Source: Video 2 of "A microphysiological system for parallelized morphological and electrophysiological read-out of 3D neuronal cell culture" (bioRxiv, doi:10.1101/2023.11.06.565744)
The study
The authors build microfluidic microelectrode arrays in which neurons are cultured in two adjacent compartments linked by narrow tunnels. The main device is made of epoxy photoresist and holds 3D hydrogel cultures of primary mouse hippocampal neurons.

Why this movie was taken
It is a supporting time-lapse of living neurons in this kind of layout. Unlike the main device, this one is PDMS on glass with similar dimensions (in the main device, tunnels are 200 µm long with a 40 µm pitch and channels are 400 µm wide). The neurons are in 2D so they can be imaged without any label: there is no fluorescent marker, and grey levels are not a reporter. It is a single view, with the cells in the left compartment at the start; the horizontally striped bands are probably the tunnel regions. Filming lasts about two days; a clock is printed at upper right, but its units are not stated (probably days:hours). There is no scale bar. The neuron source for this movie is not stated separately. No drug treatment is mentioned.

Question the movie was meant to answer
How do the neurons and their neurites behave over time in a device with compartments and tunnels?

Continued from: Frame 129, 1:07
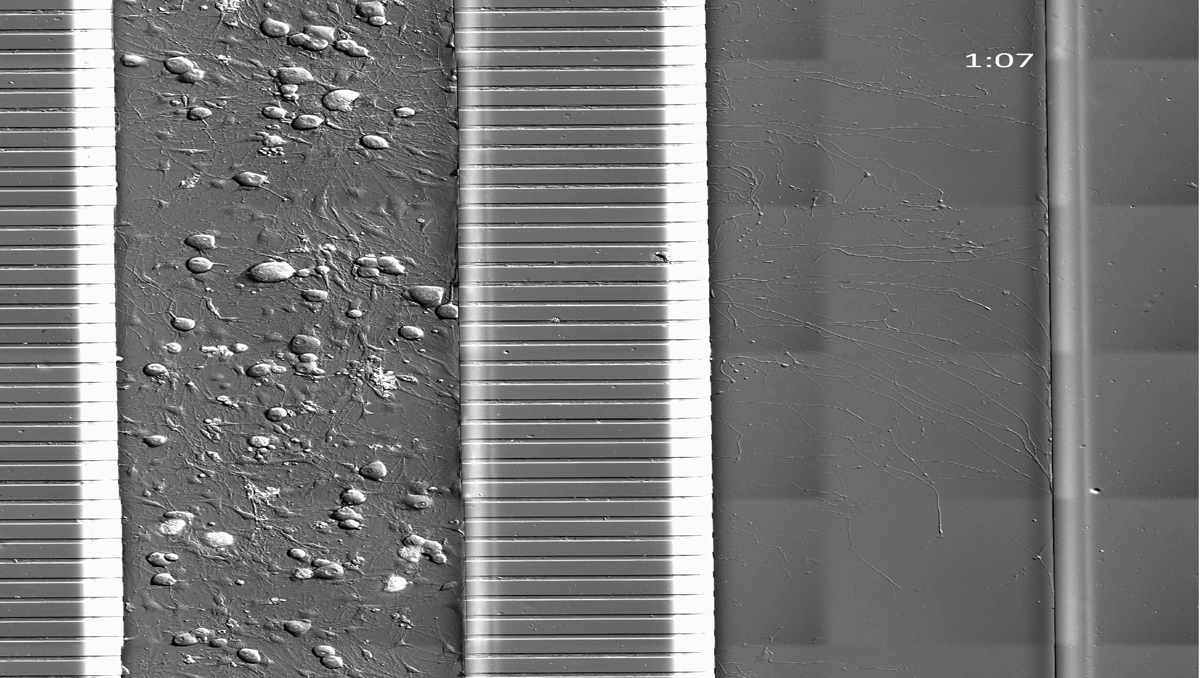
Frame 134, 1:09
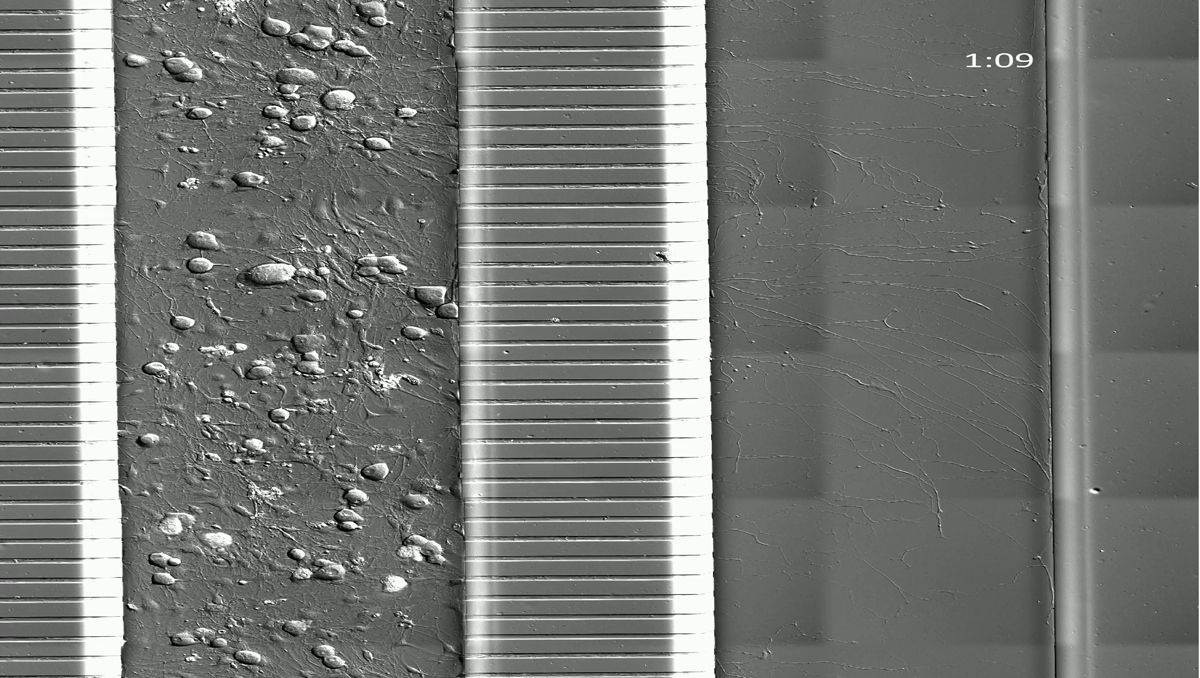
The axons are now exploring selectively rather than advancing as one front. Those that met the far wall keep creeping along its foot, and short new stretches of process appear near the wall higher up, still with none visible beyond it. This supports contact guidance. In open floor, the lower branch's distinct tip still holds almost the same place, extending a pause that has now lasted about six hours. It is not inactive: a thin side process runs back from the tip, and a second process grows down beside the shaft. Pausing and branching often go together, but I cannot resolve the growth cones here.

In the source compartment, the spiky clump again sends a tapered extension toward the tunnel wall around 1:08, and it persists. This suggests a live, motile cell in or against the debris, probably glial. A large soma in the middle looks flat and low in contrast, but its outline and nuclear detail remain, so spreading fits better than collapse. A cell in a small cluster below it becomes compact and bright. Most other neurons hold position, with small shifts consistent with neurite tension.

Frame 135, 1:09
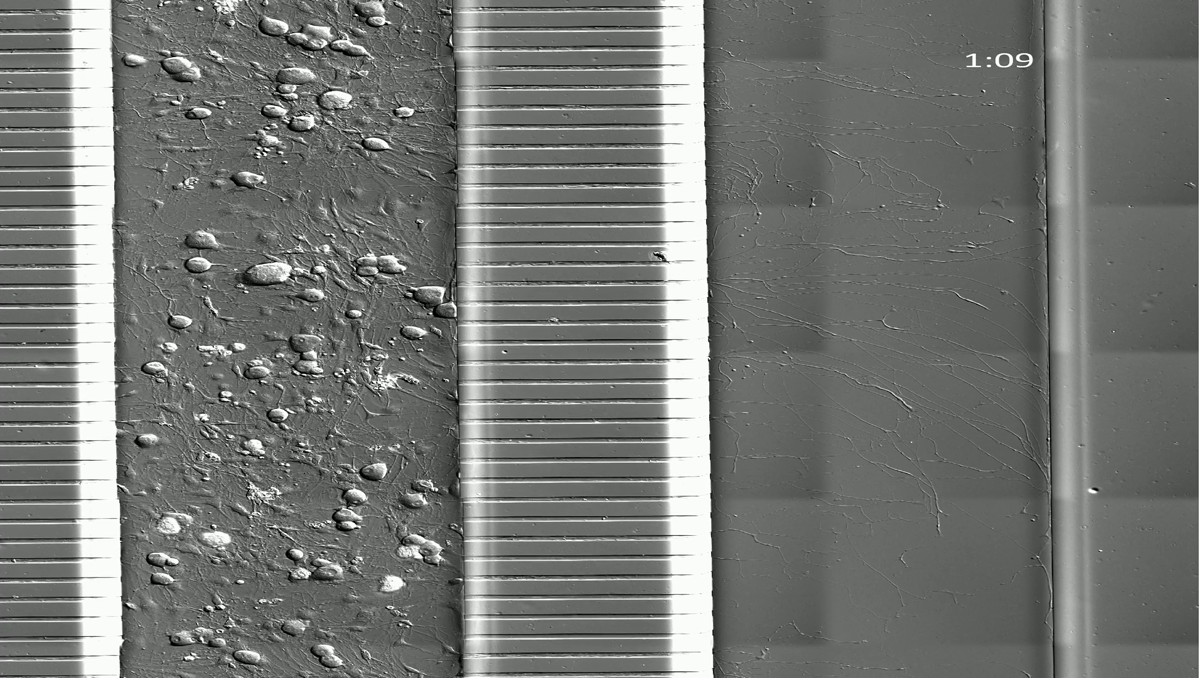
The culture is in another holding phase, as expected within a single clock hour. The lower branch's growth cone has still not visibly advanced, which fits the earlier reading of a pause, and the axons that reached the far wall still lie along its foot with none visible beyond it. Most small shifts of somata match a shift of the whole field, walls included, so they are not evidence of neurite tension.

Irregular, textured lines run along the walls of several tunnels in both frames. These are probably axons hugging the walls, as the innervated exits imply, though the wall edges prevent counting them.

In the source compartment, a granular cell or fragment touching a neuron near the tunnels gathers into a more compact shape, perhaps contracting or being pulled by neighbouring processes. One soma in the upper part looks lumpier, which could be early membrane failure, but the change is too slight to call death. The spiky clump keeps its tapered extension, and the surrounding network stays intact.

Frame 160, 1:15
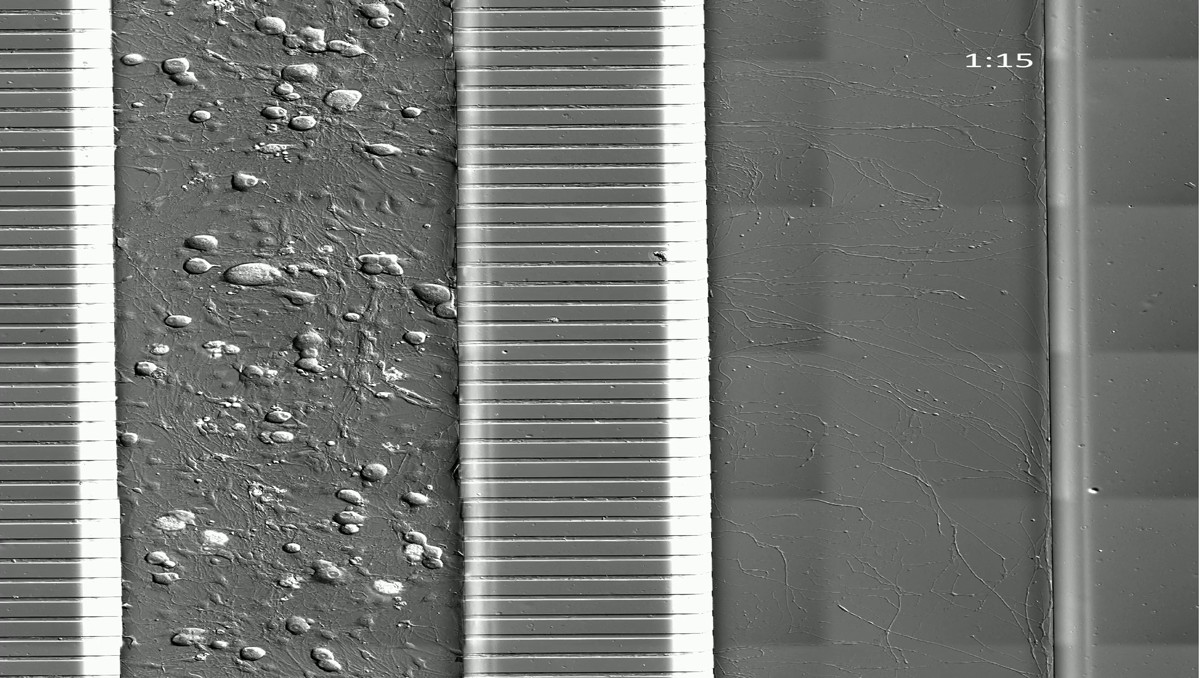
The axons have resumed broad advance, and innervation of the far compartment is becoming denser and wider. The lower branch that had paused starts again around 1:09-1:10, sending a thin new process past its old tip toward the far wall, roughly 20-30 µm per hour averaged over the interval. Its growth cone therefore stalled rather than failed. Newer branching axons occupy the formerly bare lower floor, while more processes reach the wall and line its foot. I still see none beyond it, and no obvious somata follow.

In the source compartment, two neurons shift mainly in the second half: one draws up beneath a neighbour, another moves to the foot of the opposite wall. Remodelling neurites probably pull them. The neuron near the tunnel wall that flattened about a day into filming has rounded back into a smooth oval by about 1:10, so it had not died. A large soma near the middle now flattens and roughens around 1:13-1:14; its nucleus can still be made out, so the same reversible spreading is as likely as death.

The spiky clump shrinks as spindle-shaped extensions lengthen toward the tunnels. This supports living cells emerging from or dispersing the debris, though their identity remains uncertain.

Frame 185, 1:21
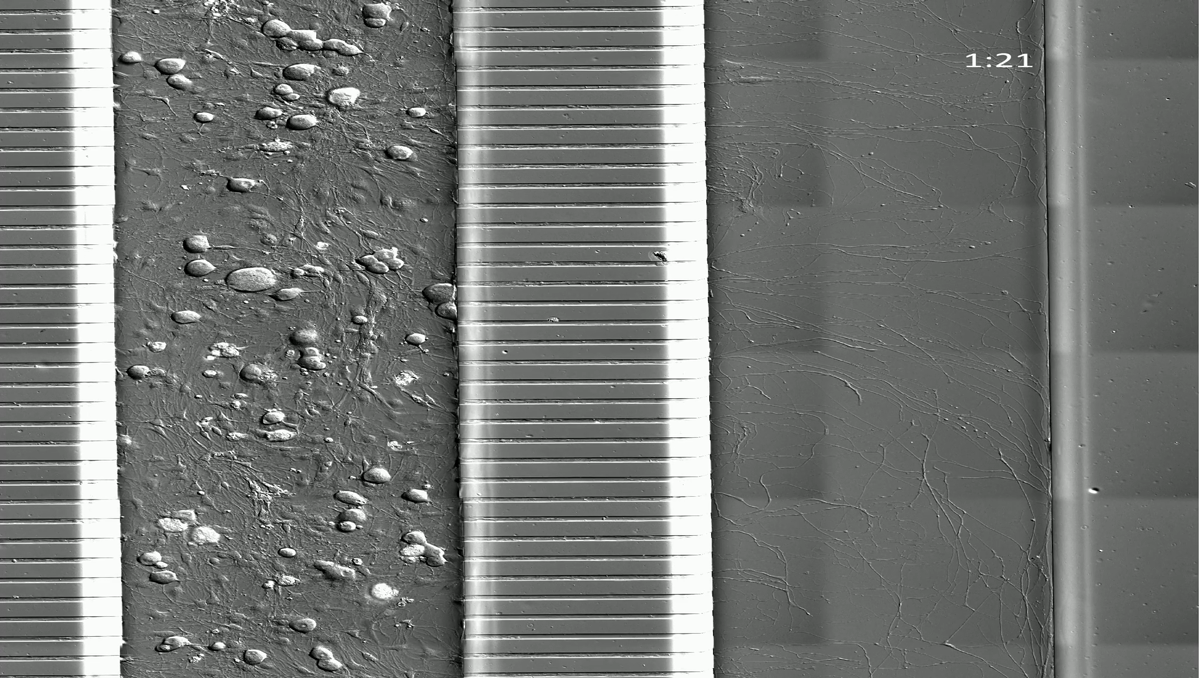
The axons are now filling in and rearranging their territory rather than sending out a new leading front. In the far compartment, short branching processes thicken the lower exits and the floor below the middle fan, and axons accumulate along the far-wall foot, with none visible beyond. The formerly paused branch now follows a different, kinked course, as expected if growth cones and attachment points keep reshaping the shaft.

Around 1:18-1:19, spindle-like bodies, thicker than axons, appear just outside three upper exits. At least two leave their exits and move outward along the axons; the lowest reaches an axon bundle and broadens against it by 1:21. A bundle thickening in place would not detach, so these are probably migrating cells, perhaps glia using axons as tracks. The tunnels would then exclude large somata but not slender cells.

In the source compartment, the spiky clump's tapered extension persists to about 1:18, then fades, suggesting retraction or migration. Beside it, elongated cells and processes align into a denser strand. A spindle-shaped neuron rounds up and shifts toward the tunnels, probably under neurite tension. One large lower soma is flat and irregular with its nucleus still visible, while another flat one rounds up into a smooth oval by about 1:20, again showing that flattening can reverse.

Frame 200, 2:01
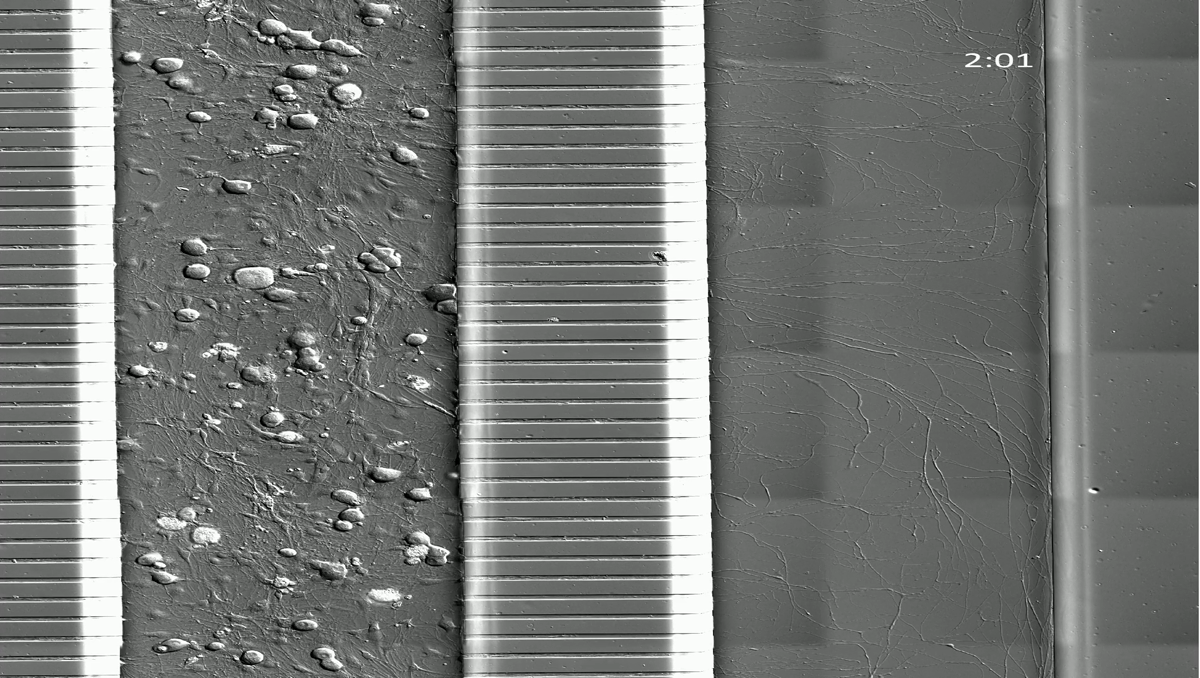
Slender cells are following the axons into the far compartment. The leading one moves steadily along the axon track from an upper exit to nearly two fifths of the way across, at roughly 17-25 µm per hour. A second lies behind it on a neighbouring track without clear net advance, and the third stays beside the axon bundle it reached, losing its bulky outline. Separate bodies moving on axon tracks favour migrating, probably glial, cells; the tunnels would then exclude large somata but not slender cells. In other PDMS devices, channel width decides this: 10 µm let nuclei through, while 5 µm passed only processes (PMC8007719). In the source compartment, a spindle-shaped cell or process beside the dense strand elongates to the tunnel wall, perhaps the same behaviour one step earlier.

The axons continue to remodel. The lower branch and a curved neighbour thicken, probably as further axons join them, while fine loops near the lower exits fade, suggesting retraction. Axons still stop at the far wall.

The largest oval neuron shortens by about a fifth and becomes blocky from about 1:22-1:23, while keeping a sharp edge, so it may be contracting or failing. A bright granular body lower down lengthens again, a shape change it has made back and forth for hours. Most neurons and the network persist.

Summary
Dissociated neurons regrow neurites, and narrow tunnels let those processes pass while holding back large somata. At 0 h, rounded neurons sat almost bare; within about half an hour fine processes surrounded an upper cluster, while small, probably non-neuronal cells spread. By 06 a mesh filled much of the upper compartment, and by 12 a branched network reached both side walls and had entered tunnels. The first process, probably an axon, emerged into the empty compartment at 14; more followed at 15-16 and fanned out by 20. The first reached the far wall at 1:01 and the middle fan at about 1:02-1:05, then ran along its foot. Crossing took about 10-11 hours, or roughly 25-35 µm per hour depending on the device dimension used as scale. This suits growth-cone advance, presumably driven by actin and microtubules. Later, axons paused, branched, appeared to bundle, and by 2:01 occupied much of the floor. A few large cells swelled and turned granular early, and probably died. Several others flattened with their nuclei still visible, and some later rounded up again. Somata shifted, probably under neurite tension. The network persisted, and slender cells followed the axons across.

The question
The movie answers the question clearly for overall growth and partly for mechanism. Neurites fill the home compartment first, enter the tunnels (visible by 12), emerge into a compartment that had no visible neurites (14), fan out (20), span it and line its far wall (1:01 to 1:09), then thicken and rearrange (2:01). Large somata stay behind, so the tunnels separate processes from neuron bodies. Slender cells pass, so the barrier is incomplete. Threads inside the tunnels are visible, but wall edges hide exact entry times and numbers. Without labels, axon identity, bundling, cell type and death remain inferences. One 2D PDMS view cannot show electrical activity, reproducibility or behaviour in 3D hydrogel.

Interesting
First, slender bodies appear outside three upper exits from about 1:18, and one travels along axons to nearly two fifths of the way across by 2:01. They could be glia using axons as tracks, as Schwann cells do elsewhere. Some somata also look large for hippocampal neurons, which may point to a sensory source. Confidence is good for migration and low for identity. S100, GFAP and peripherin staining, with a nuclear dye, would test both.

Second, one arm of a forked lower axon stalled from about 1:03 to 1:09, branching from its tip, then resumed, while its sister ran on to the wall and others followed the wall foot. Growth cones may switch between pausing and edge guidance. Confidence is good for the behaviour and moderate for guidance. Imaging labelled actin and microtubules beside walls of different angles or coatings would test it.

Third, large somata can flatten for many hours, with the nucleus still visible, then become smooth ovals again, and somata also shift as neighbouring processes remodel. Changing adhesion and neurite tension could explain both, but migration or pushing by neighbours would look similar. Confidence is good for the reversal and moderate for the cause. Laser-cutting a neurite should make the soma recoil, and a viability dye would separate spreading from death.

